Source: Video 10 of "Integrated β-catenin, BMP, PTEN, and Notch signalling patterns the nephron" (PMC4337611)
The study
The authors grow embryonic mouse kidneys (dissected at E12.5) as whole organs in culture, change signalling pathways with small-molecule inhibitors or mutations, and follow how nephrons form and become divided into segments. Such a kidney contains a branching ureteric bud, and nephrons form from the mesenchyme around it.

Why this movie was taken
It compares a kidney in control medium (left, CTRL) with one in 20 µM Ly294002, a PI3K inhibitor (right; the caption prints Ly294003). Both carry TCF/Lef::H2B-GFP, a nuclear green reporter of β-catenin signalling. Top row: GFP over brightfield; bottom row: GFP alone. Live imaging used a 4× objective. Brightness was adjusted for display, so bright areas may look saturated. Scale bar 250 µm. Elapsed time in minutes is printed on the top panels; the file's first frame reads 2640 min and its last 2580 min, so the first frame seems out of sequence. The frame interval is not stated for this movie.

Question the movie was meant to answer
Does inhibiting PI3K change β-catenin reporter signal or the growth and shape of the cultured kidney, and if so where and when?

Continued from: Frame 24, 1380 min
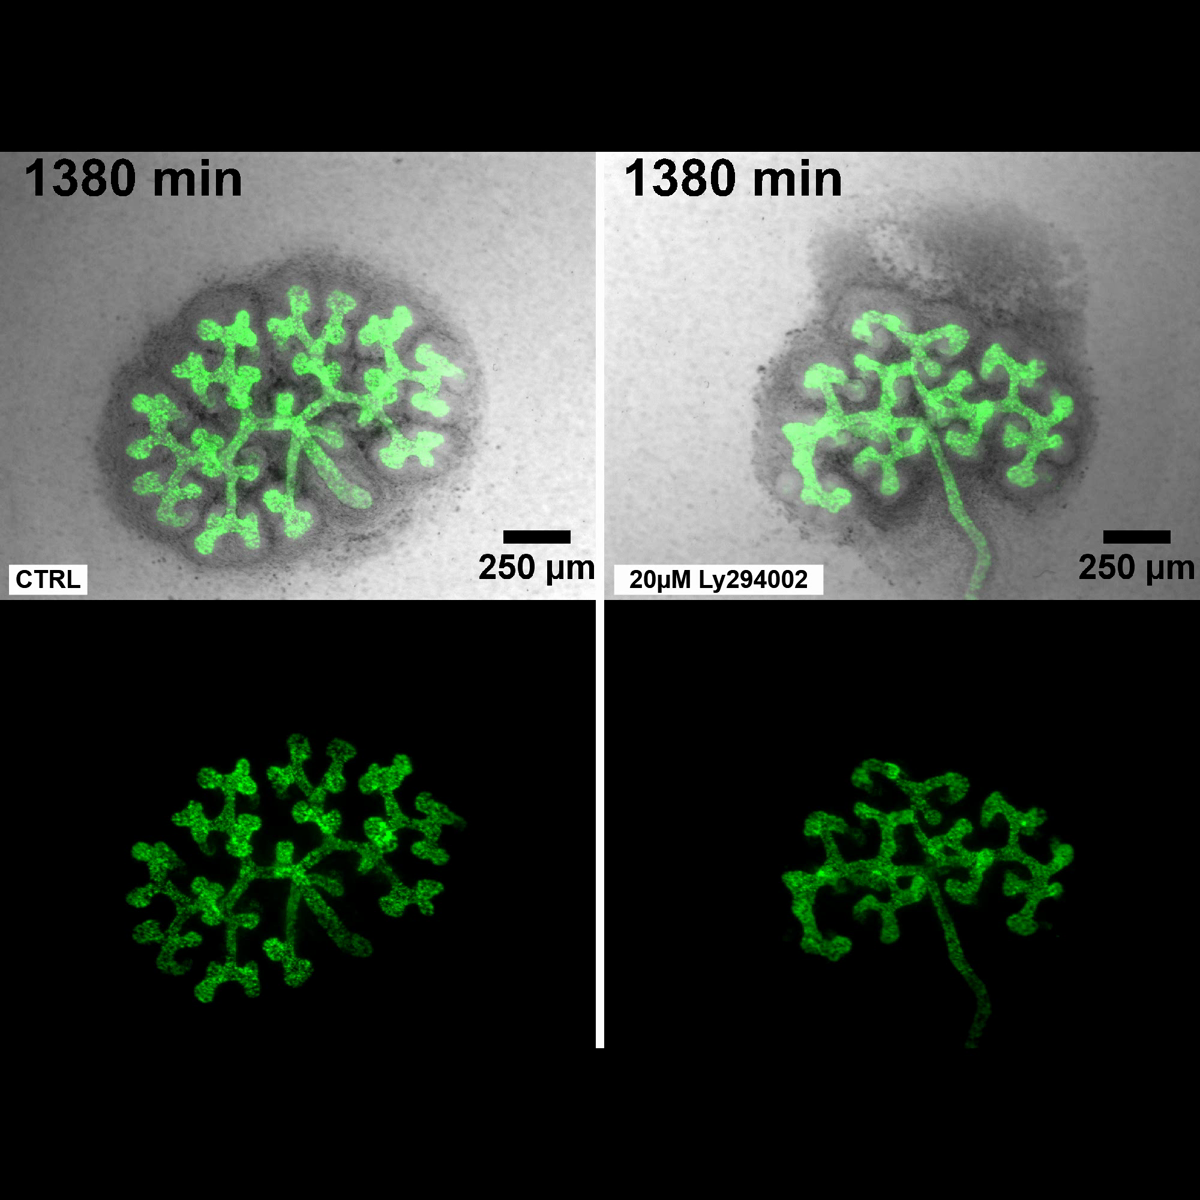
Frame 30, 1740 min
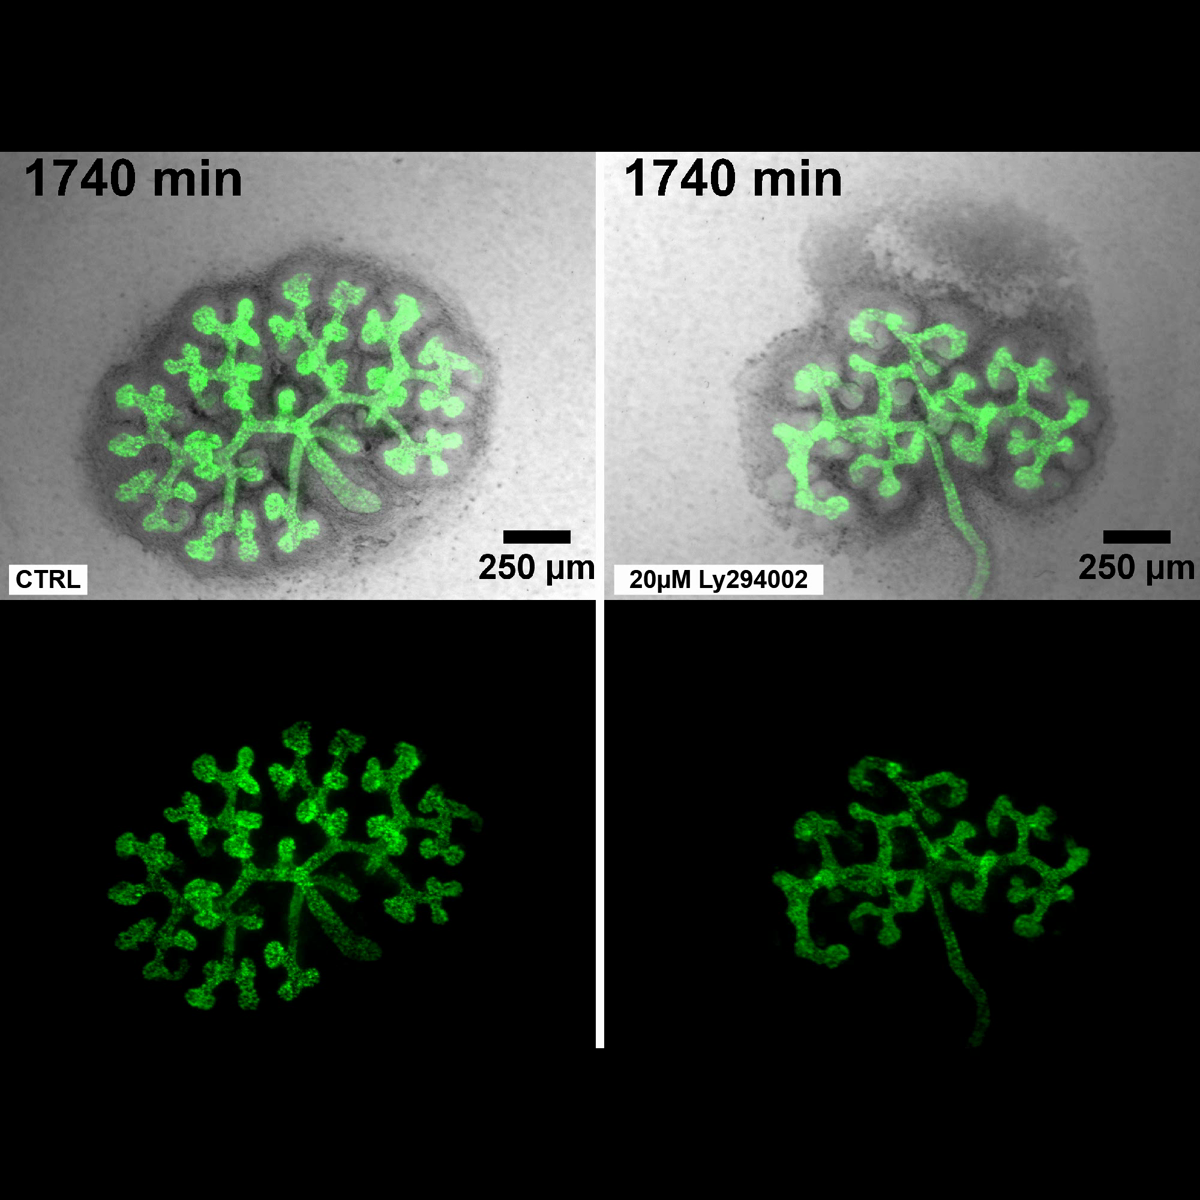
Nephron formation is becoming conspicuous in the treated kidney. The rounded bodies sharpen and enlarge in the crooks of its branches, including inside the curling upper hooks and beside the lateral lobe. The one in the fork above the lobe now shows a slit-like internal line, perhaps the start of folding. In other work PI3K inhibition pushes nephron progenitors into premature differentiation through β-catenin and makes nephrons abnormally large (PMC4400645), which fits bodies around so many tips. They carry only faint reporter, which may mean modest or brief β-catenin activity. Control nephrons also progress: the curled body against a lower branch gains internal folds and keeps weak reporter.

Control tips finish another split: the lowest T resolves into two stalks with lobed ends, and the tip beside the ureter gains distinct buds. Treated tips mainly lengthen and curl, with small forks on the side opposite the lobe. Both trees widen by about 9 to 10%, but the treated spread comes from thinner, longer branches, because its reporter-bearing area barely changes while the control's grows by almost a fifth.

The control ureter keeps widening as layered mesenchyme gathers around it; the treated ureter stays thin. The treated tree is now roughly a quarter dimmer than at its early peak, although its ureter is not.

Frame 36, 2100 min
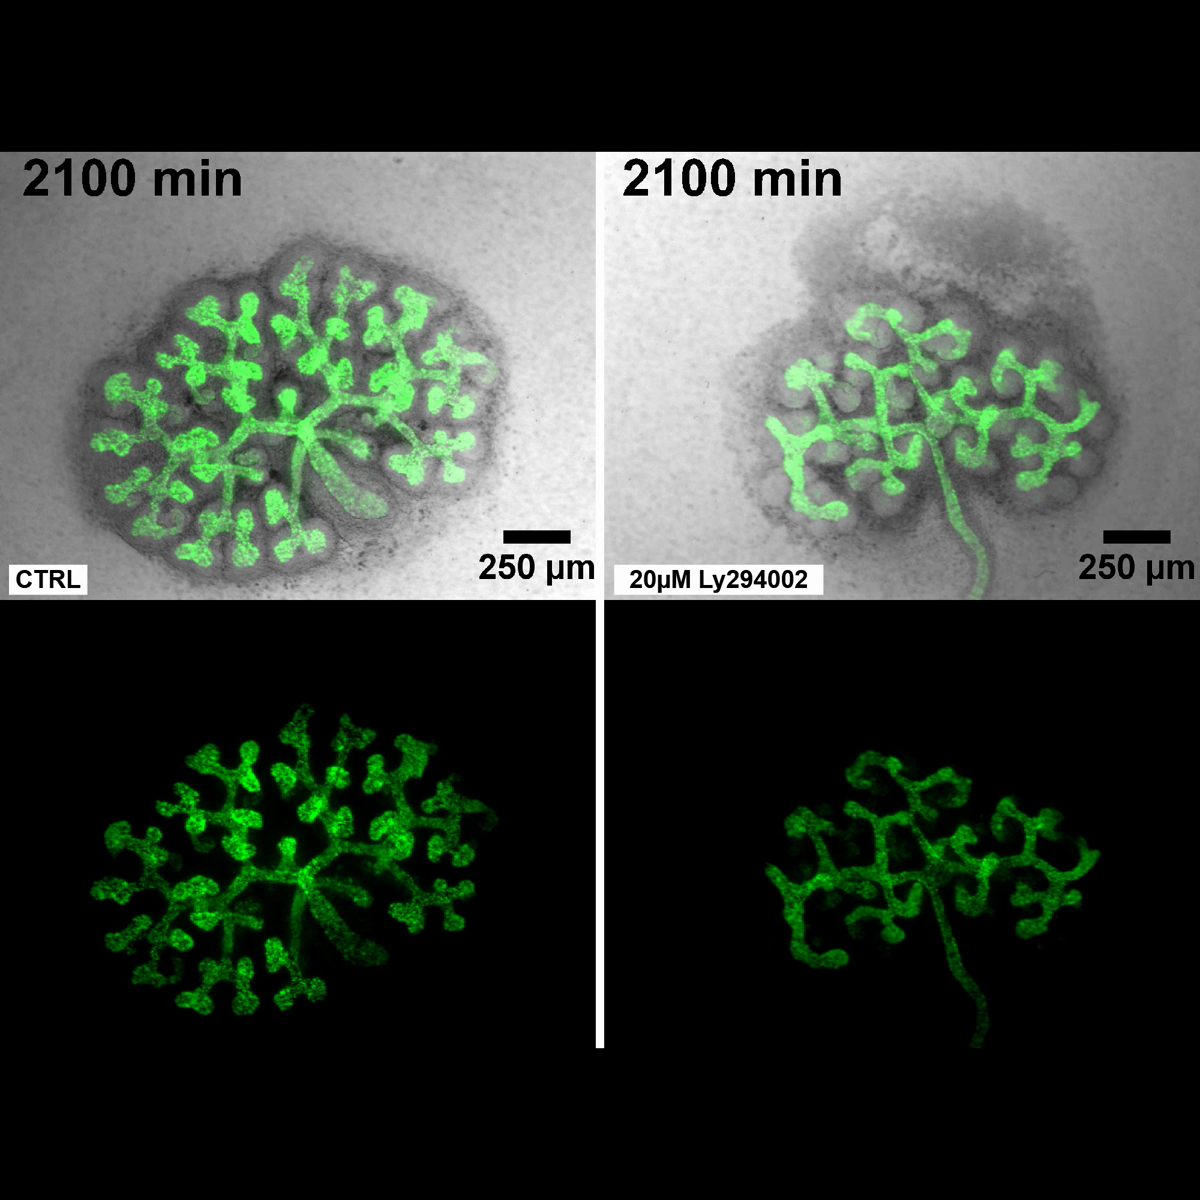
The treated bud has almost stopped adding tissue. Over six hours its tree widens by about 5% but gains no reporter-bearing area and no net tips, while the control tree widens by about 8% and keeps adding both. Control ampullae keep dividing: tips farthest from the ureter lengthen their stalks and become two- or three-lobed. Treated tips elongate, bend and narrow. The upper hooks curl more tightly around the rounded bodies beside them, and both the lateral lobe's upper end and the outermost tip opposite it taper to slim points. Tips may be losing their progenitor-rich ampulla because RET–PI3K signalling is weak, or because the nephron progenitors that supply GDNF are being used up; the movie cannot separate these. Growing nephrons could also help bend the branches.

Those bodies enlarge and become better defined, and the one in the fork above the lateral lobe is now heart-shaped with a cleft, which supports continued nephron morphogenesis under the drug. Weak reporter remains inside several of them and inside control nephrons, though some of the haze could be out-of-focus bud.

The treated bud keeps dimming gradually, to about a quarter below its early level. It lacks the control's bright inner ampullae, yet control outer tips have faded as well, so the contrast lies mainly in the inner tree.

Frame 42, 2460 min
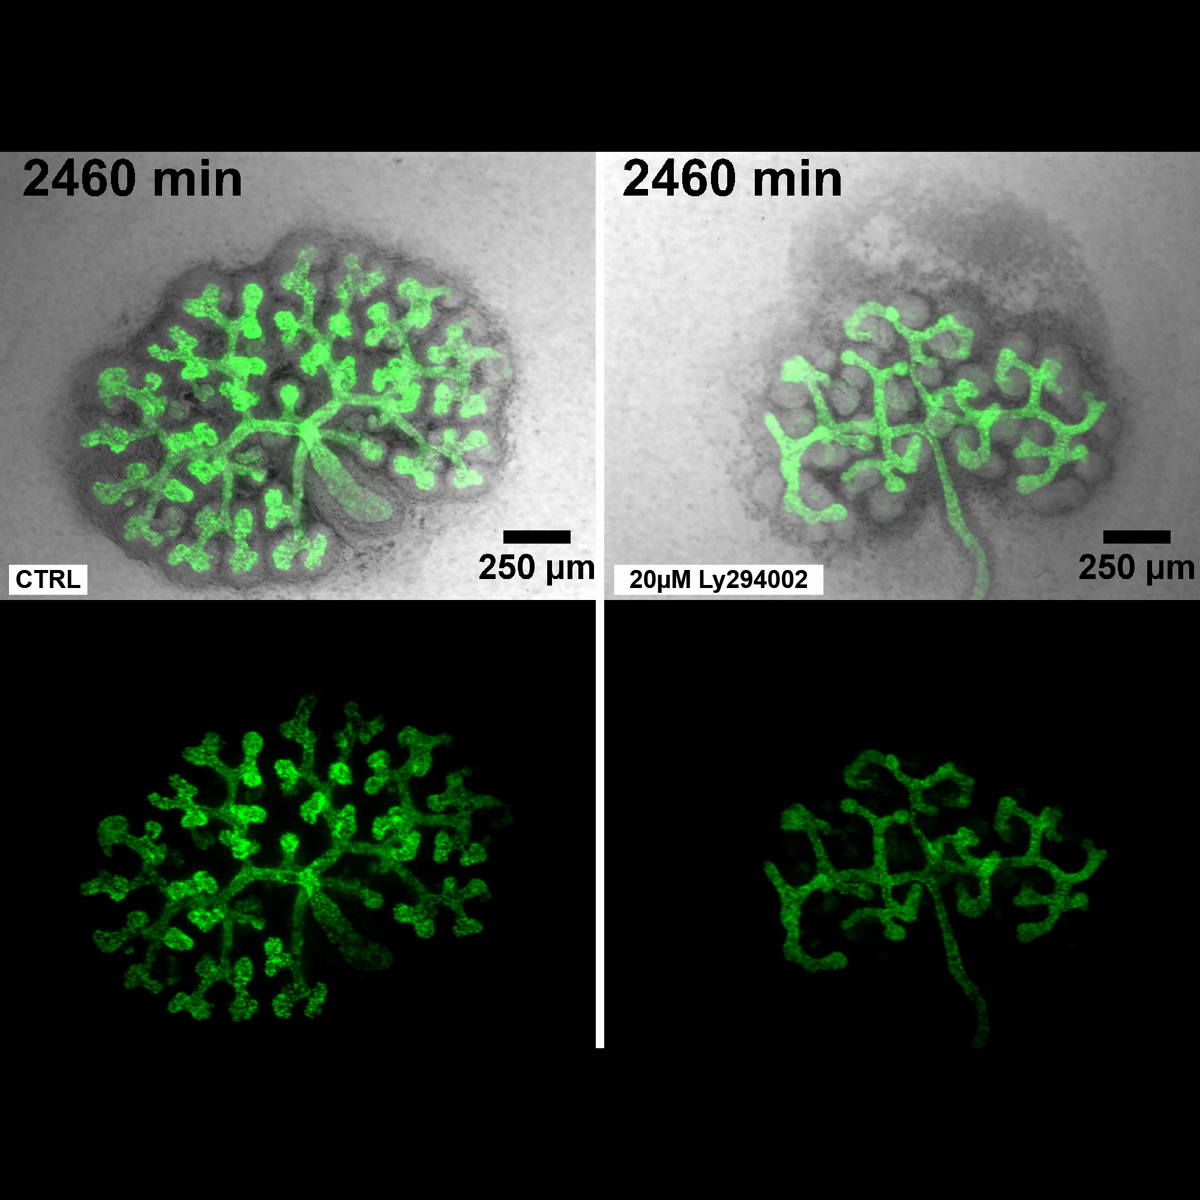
Growth of the treated ureteric tree has nearly stalled while its nephrons continue to develop. Over six hours it widens by only about 2%, against about 5% for the control, and its hooks and tapered tips keep their layout with almost no new forks. Control outer tips still lengthen their stalks and become lobed, although their spread has also slowed. Treated tips may have too few progenitors left to rebuild ampullae, or too little GDNF reaching them from a shrinking progenitor mesenchyme.

The rounded bodies in the treated crooks enlarge and bulge at the margin. The one in the fork above the lateral lobe keeps its internal cleft as it grows, perhaps a vesicle folding toward a comma or S shape. In other work nephrons that had formed before PI3K inhibition grew exceedingly large (PMC4400645), so this growth may be part of the drug response rather than mere tolerance of it.

Faint reporter persists inside several bodies, weaker than in the early vesicles. The treated bud has lost about 30% of its early brightness without losing signal, whereas the control's brightest inner tips are unchanged and its outer tips have dimmed. Retained H2B-GFP could mask a larger fall, especially if treated cells divide less.

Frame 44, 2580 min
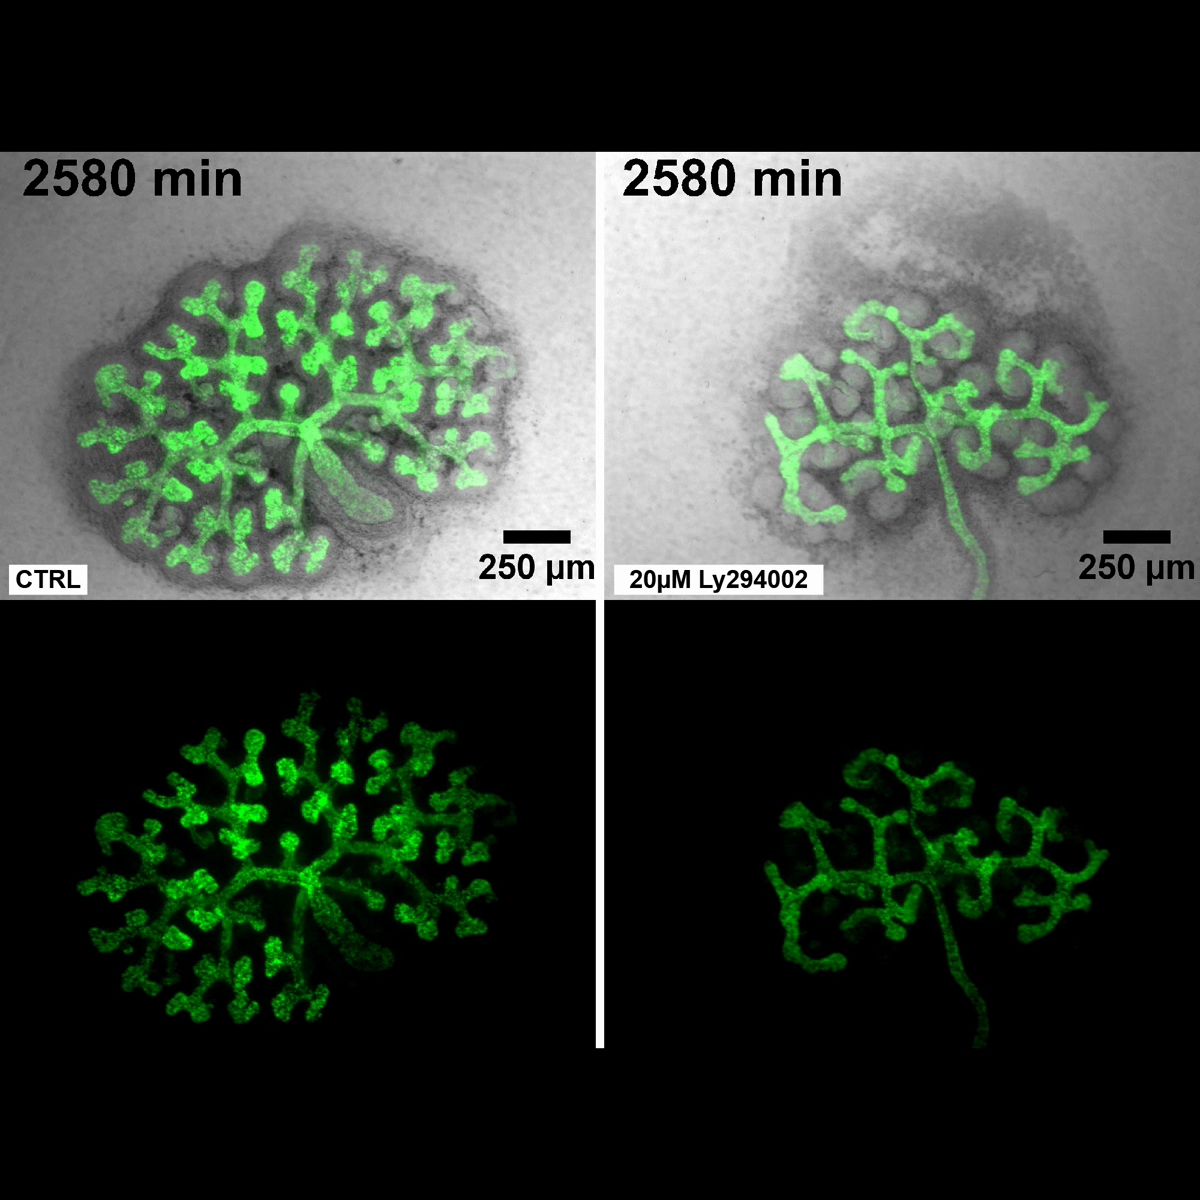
Little changes in these two hours, so the kidneys keep the difference they had already built. The control ureteric tree extends by only about 1–2%, mainly at its outer tips, while the treated tree barely moves and adds no clear forks. Its hooked, tapered tips persist beside rounded nephron bodies, including the one with an internal cleft. Rounded or folded bodies with faint GFP also sit in some control crooks, so weak nephron signal is not confined to the treated kidney.

Over the movie, PI3K inhibition goes with a gradual loss of branching and swollen tips, while nephron formation continues. The treated bud reporter falls by about 30% from its early peak but is never lost, which argues against complete shutdown of β-catenin activity, although stable H2B-GFP could mask a larger fall. Two causes are plausible: weaker RET–PI3K signalling in the bud, and loss of GDNF as nephron progenitors differentiate early, which PI3K inhibition is known to cause (PMC4400645). The movie labels neither tip signalling nor progenitors. Ly294002 also inhibits other kinases, including mTOR, and only one kidney per condition is shown.

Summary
The kidney grows through exchange between the ureteric bud and the mesenchyme around it: the mesenchyme promotes bud branching, and the bud helps trigger nephron formation. At 60 min the two kidneys had similarly sized trees with swollen tips. Both kept splitting tips afterwards, so PI3K inhibition did not block bifurcation at first, but the treated bud fell behind by 720–1020 min: from 420 to 1020 min the control roughly doubled its tips to about 35, while the treated tree stayed near 20. It then reached about 30 tips by 1440 min and stopped, as its tips lengthened, narrowed and hooked; the control passed 70.

Rounded bodies, probably early nephrons, appeared in both kidneys from about 720 min and became conspicuous in treated crooks by 1380–1740 min. They enlarged, and one showed an internal cleft from 1740 min. From 420 to 2580 min the control tree widened from roughly 0.9 to 1.6 mm and the treated tree from 0.85 to 1.3 mm; reporter-bearing area nearly tripled in the control but rose by only about a quarter under the drug. The out-of-sequence 2640 min frame shows the same outcome. Weak RET–PI3K signalling in the tips is one explanation. Another is early exhaustion of nephron progenitors, which PI3K inhibition causes along with enlarged nephrons (PMC4400645). The movie tests neither.

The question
For growth and shape the answer is fairly clear: the treated bud branches less from 720–1020 min, its reporter-bearing area plateaus from about 1320 min, and nephron-like bodies still form and enlarge. For reporter signal the answer is a gradual fall without loss. The treated bud is as bright as control until about 720 min, about 10% below its peak by 1020 min, 15–20% by 1380 min and 30% by the end, while its ureter holds steady. The control's brightest tips do not change, but its outer tips dim too, so the difference lies mainly in the inner tree. Slimmer branches, tissue flattening, display adjustment and stable H2B-GFP limit the reading. Two companion movies strengthen it: bud signal also declined and growth lagged in a second Ly294002 kidney, which was dim from the start, and in one given Ly294002 with DAPT. Faint nuclear signal inside nephron bodies occurs in both kidneys from about 720 min, but the 4× view cannot show whether nephron β-catenin activity changed.

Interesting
1. Treated tips curl around the rounded bodies (1380–2640 min). Growing nephrons may bend thin branches, or tips may elongate unevenly. Curled tips also occur in a companion kidney given the Notch-pathway inhibitor DAPT alone, so hooks do not need Ly294002. The association is clear, the cause uncertain. Test: block nephron formation under the drug, for example with Wnt4 loss, and see whether hooks persist.

2. The control ureter widens from about 50 to 80 µm within layered mesenchyme; the treated one stays thin. The control ureter was cut short and may have filled with fluid. In a companion pair that began with ureters of similar length, though, the one given DAPT roughly doubled in width while the one given DAPT plus Ly294002 did not change, so a drug effect is moderately likely. Test: section matched ureters for lumen size, proliferation and smooth muscle.

3. Outermost control tips dim from about 1200 min while the inner tree stays bright; the treated tree dims more evenly. Peripheral tips may signal less, dilute H2B-GFP by dividing faster, or lie out of focus. Confidence is good for the pattern, low for its meaning. Test: confocal stacks with a short-lived reporter or Axin2 transcript staining, plus EdU.

